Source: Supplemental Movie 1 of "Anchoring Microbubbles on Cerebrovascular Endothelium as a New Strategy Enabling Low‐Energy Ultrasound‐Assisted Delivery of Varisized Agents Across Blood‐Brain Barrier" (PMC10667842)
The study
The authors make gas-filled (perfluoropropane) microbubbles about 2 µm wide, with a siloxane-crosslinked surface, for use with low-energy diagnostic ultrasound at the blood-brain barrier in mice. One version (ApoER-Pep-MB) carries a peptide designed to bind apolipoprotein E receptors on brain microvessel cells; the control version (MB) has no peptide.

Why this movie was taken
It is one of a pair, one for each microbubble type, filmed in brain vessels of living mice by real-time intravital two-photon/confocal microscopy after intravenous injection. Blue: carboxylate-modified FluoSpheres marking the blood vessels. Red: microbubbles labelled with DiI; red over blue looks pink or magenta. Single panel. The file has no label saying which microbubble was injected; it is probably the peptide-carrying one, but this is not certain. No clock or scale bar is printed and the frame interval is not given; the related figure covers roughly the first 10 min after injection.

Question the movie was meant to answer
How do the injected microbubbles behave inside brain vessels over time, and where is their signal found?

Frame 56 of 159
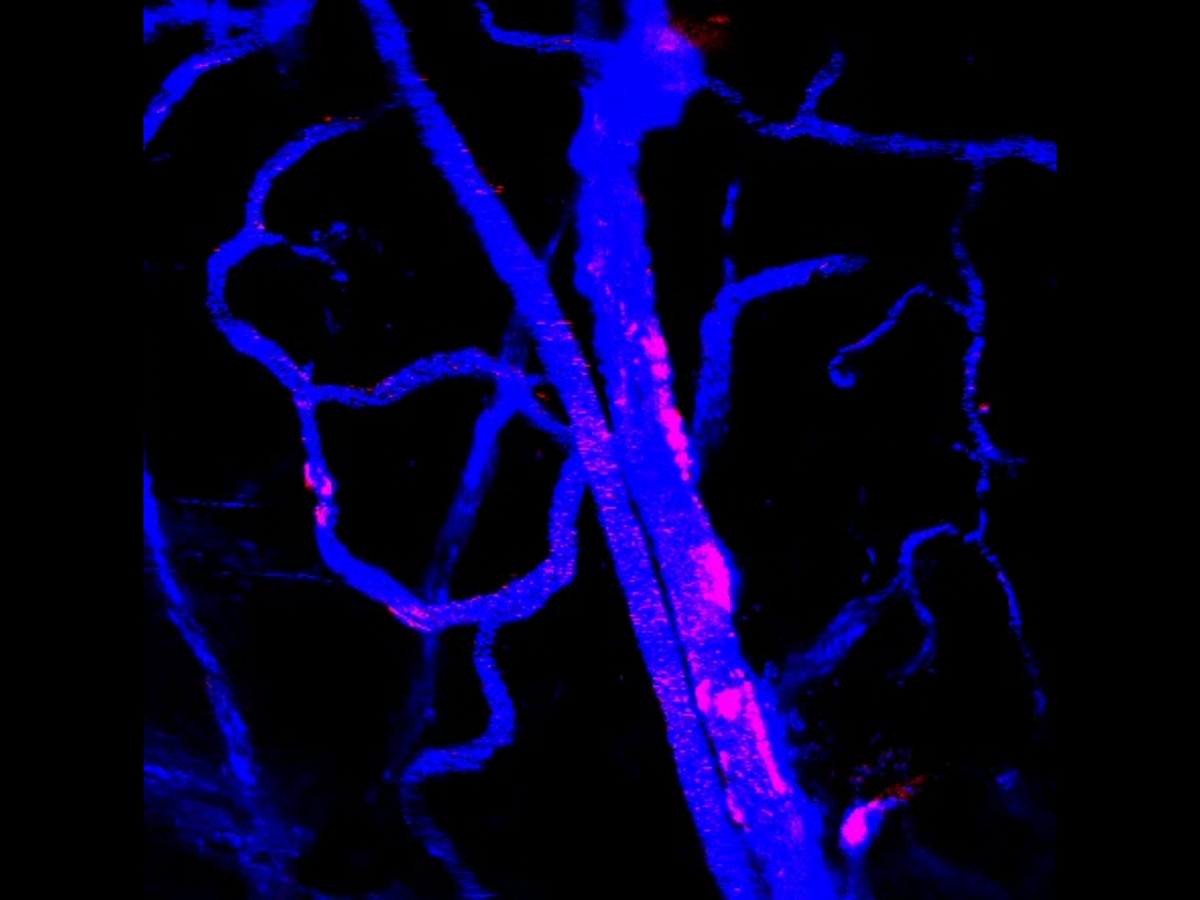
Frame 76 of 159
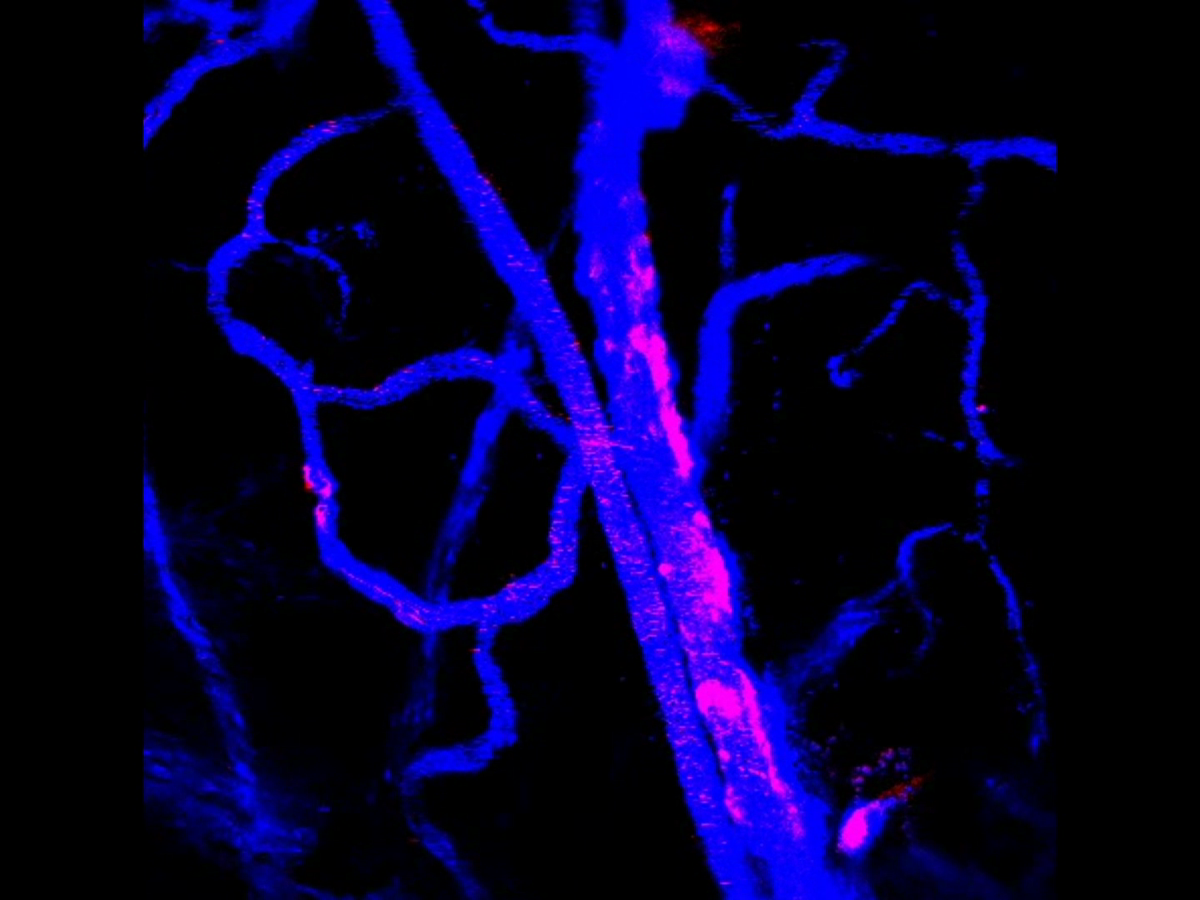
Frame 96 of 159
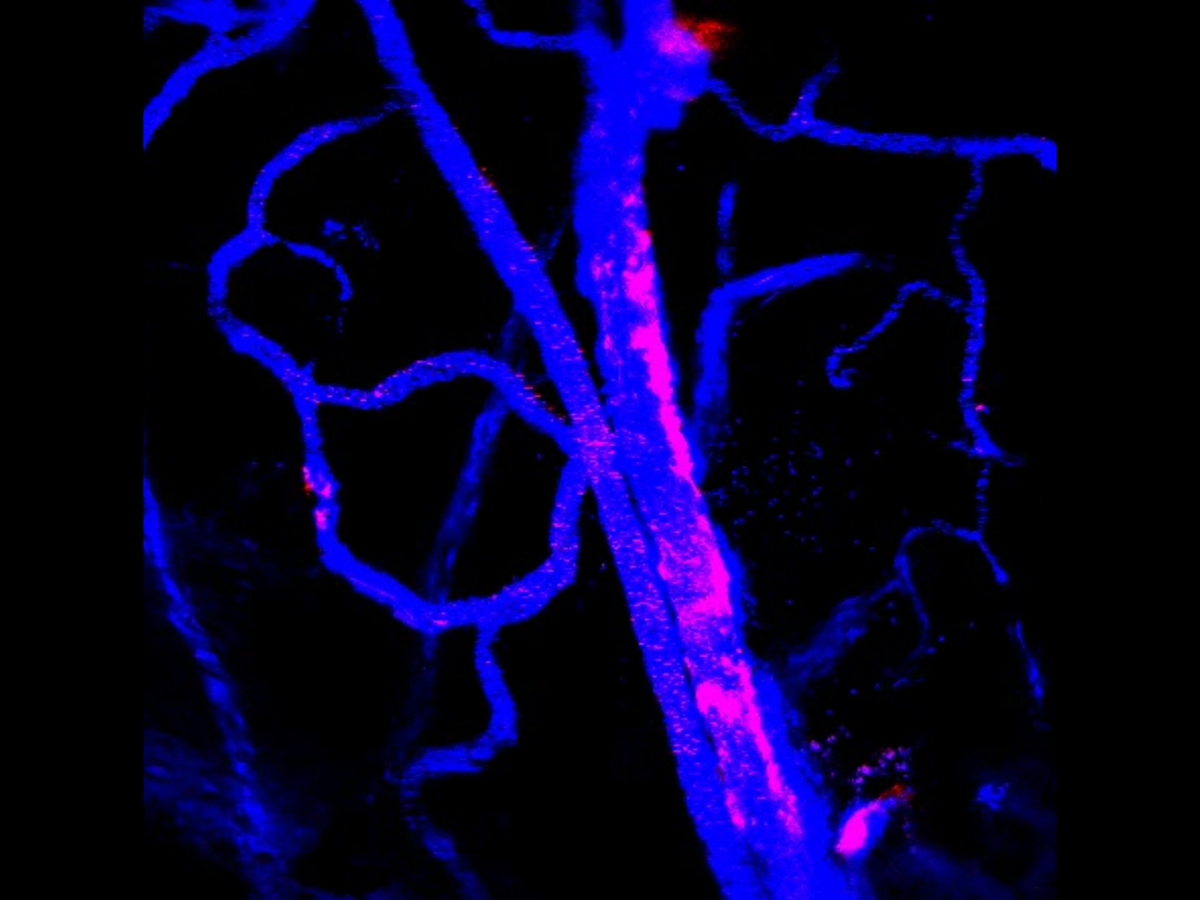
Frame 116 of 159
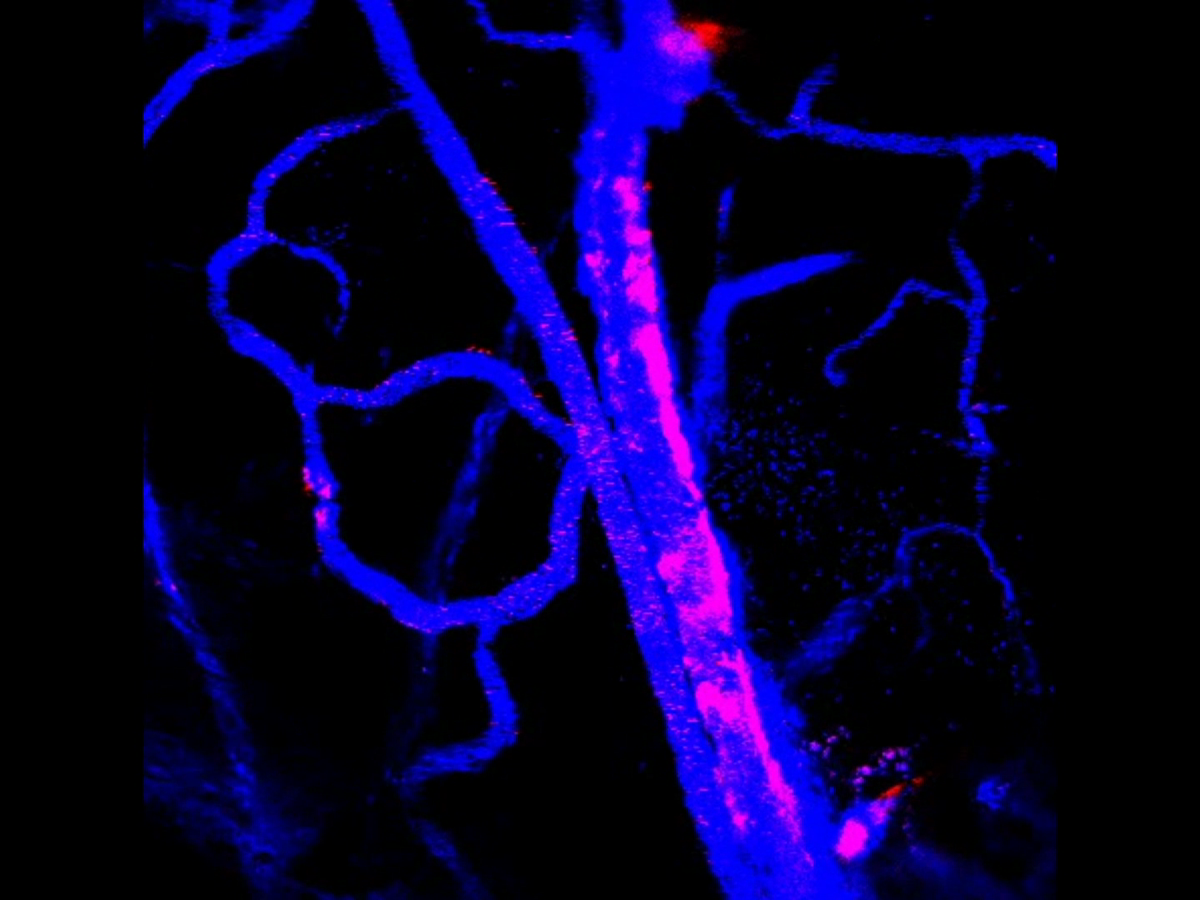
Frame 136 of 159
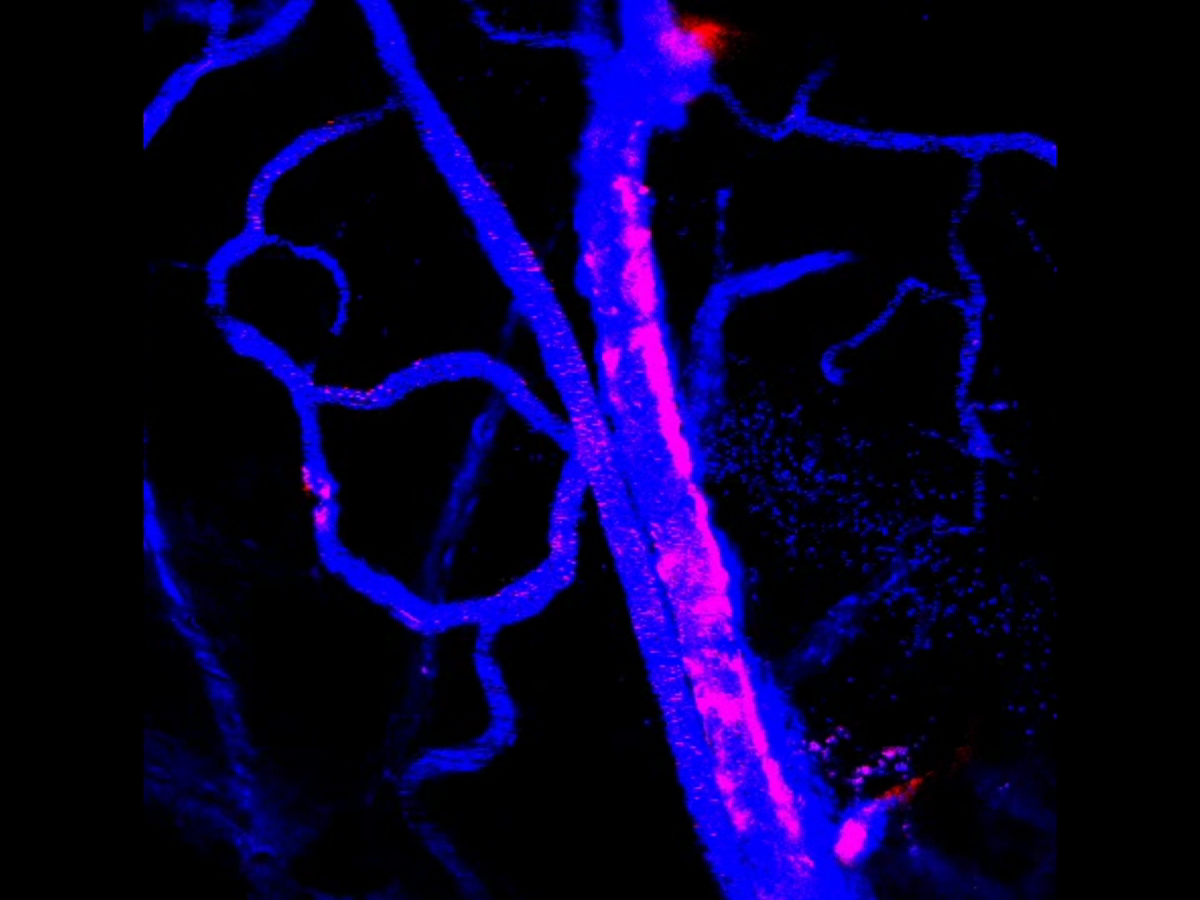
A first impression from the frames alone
A cloud of separate FluoSphere particles without obvious DiI appears on one side of the venule. Seen: a few dots at 74-76, clear by 92-96 and about doubled at 111. They lie almost only on the side of the DiI-laden margin, and most change place from frame to frame. Known: normal brain extracellular spaces are far too narrow for most polymer beads to move freely. Inference: mobile beads would need an open fluid space, such as a subarachnoid, perivascular or surgical-window space. The one-sided start makes local escape at the tributary junction worth testing. Dots with no DiI would mean bead escape without bubble escape, possibly size-selective. Refocusing into fluid already holding beads fits too.

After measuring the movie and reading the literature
Tracer beads spread beside one brain-surface venule
In one movie of one mouse, fluorescent beads meant to stay in the blood appear outside the vessels on one side of a venule, near the mouth of a small tributary, and drift away from it, which is probably a local leak, although a focus change at about the same time means the leak itself was not directly seen.

What is missing comes first. There is no z-stack, no recording before bubbles and no beads-only control, so nobody has seen a bead cross a vessel wall. What follows rests on one event in one movie; the other movie opened, of plain bubbles in a different field, has none.

The dots are real. Outside the vessels on the right they rise from 1 at frame 73 to 120 at frame 148; sharp jumps at 74, 92, 111 and 129 are codec refreshes on a smoother rise. Three of eight sectors gain clearly, all to the right of the venule. Right-field dots pasted into an empty left patch are all detected, so that emptiness is genuine.

The dots are mobile. Image correlation shifts right and down by 5-6.5 px per frame, while static structures give zero shift by the same method. Density also spreads rightwards from the venule-tributary confluence: half-maximum arrival runs from frame 95 to 139 across six bins. Two results go against this: the front is irregular on four of six axes, and point matching found no drift. Using the Figure 2g bar (about 0.35 µm per pixel, my reading) and 30 images per 2 min, the speed would be near 0.5 µm/s if frames are evenly spaced.

A focal leak at or near the confluence is the best reading, at 55%. The notch there fills with blue and the venule's right edge moves out. The main rival, refocusing into fluid that already held beads, has 25%. It is strengthened by global fading: 49 of 108 vessel tiles lose over 20%, peaking near the onset of the dots. It is weakened because fading occurs on both sides and does not sweep with the front. The compartment cannot be named; free motion suggests open fluid rather than dense tissue.

Size selection is not supported. One of 5506 dot detections is red, but the adjoining tributary is only 0.02% red, predicting about one; the arteriole, at 1.7%, would predict about 95. A bubble effect is untested. The skull was drilled thin, and other extravascular deposits grow in this field, so preparation injury or leaky dural vessels are likelier.

Neither Figure 2g, Figure S7 nor the text read mentions the cloud. The nearest paper opened shows focal plasma leakage from a meningeal vessel under thinned skull. What remains new is a slow, one-sided bead front. If it is a leak, it occurred without described ultrasound, a caution for this field only.

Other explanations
1. Focus rising into fluid already holding drifting beads, 25% as main cause. For: global fading of deeper vessels near onset (49 of 108 tiles); tributary outline shifts left (left edge 726 to 704, right edge 749 to 733); few stray beads already at frames 45-70. Against: fading is on both sides but dots are in 3 of 8 sectors, all on the right; no sweep in focus matches the front. Pre-existing fluid limited to the right would still fit.
2. Leak from an out-of-plane skull, dural or pial vessel that only passes the confluence, 15%. For: other extravascular deposits grow in this field, red-only patch at top (11 to 117) and DiI-plus-blue granules at lower right (red 0 to 27). Against: the early dense cluster adjoins the confluence and the drift points away from it.
3. Thin perfused vessel, labelled cells or codec noise, 5%. Against: dots fill an area, move between frames, and are absent from the matched left field.
Cause within the leak reading: peptide bubbles loosening the wall without ultrasound, ~8%. For: bubble-laden margin adjacent. Against: the DiI band runs far along the venule but dots begin beside one stretch; no matched control.

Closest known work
Nearest: PMC4400075 (opened, passages), two-photon through thinned skull: dextran-labelled plasma leaked at one meningeal vessel site over ~4 s with a second release, in an infected mouse; dural vessels described as relatively leaky. Same: focal surface-vessel leak seen through thinned skull. Different: dye rather than beads, infection, brief bursts.
PMC3197572 (opened, passages): laser-ruptured arteriole, plasma disk 119 µm within 3 s and 504 µm at 0.5 h. Same: expanding front from one site. Different: deliberate parenchymal injury, much faster.
PMC7979157 (opened, passages): 1 µm FluoSpheres moving at up to ~50 µm/s in open periarterial space. Same: single beads mobile in surface fluid. Different: injected into the cisterna magna, far faster.
PMC3938546 (opened, passages): z-stacks separate dural from cortical vessels, the test missing here.
Left as new: only a slow, one-sided front of IV beads lasting minutes beside a bubble-coated venule. My searches, open-access titles and abstracts, found no report of it.

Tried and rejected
Point-pair displacement matching: peak at zero shift, no drift; dense dots and codec residue may hide it, but it counts against the drift. Front timing: regular along x, irregular on axes at 20, 36, 60 and 90 degrees. Focus-sweep test: no sweep, but global fading near onset, which favours the refocusing rival in part. Acquisition-cycle boundaries: not separable from codec refresh. Lateral drift: within about 2 px, too small. Red in dots: field mean rises 0.01 to 1.65, and at matched blue the dots have red median 4-5 against 1-3 in vessels; I treat this as colour crosstalk or codec bleed, but faint DiI below threshold is not excluded.

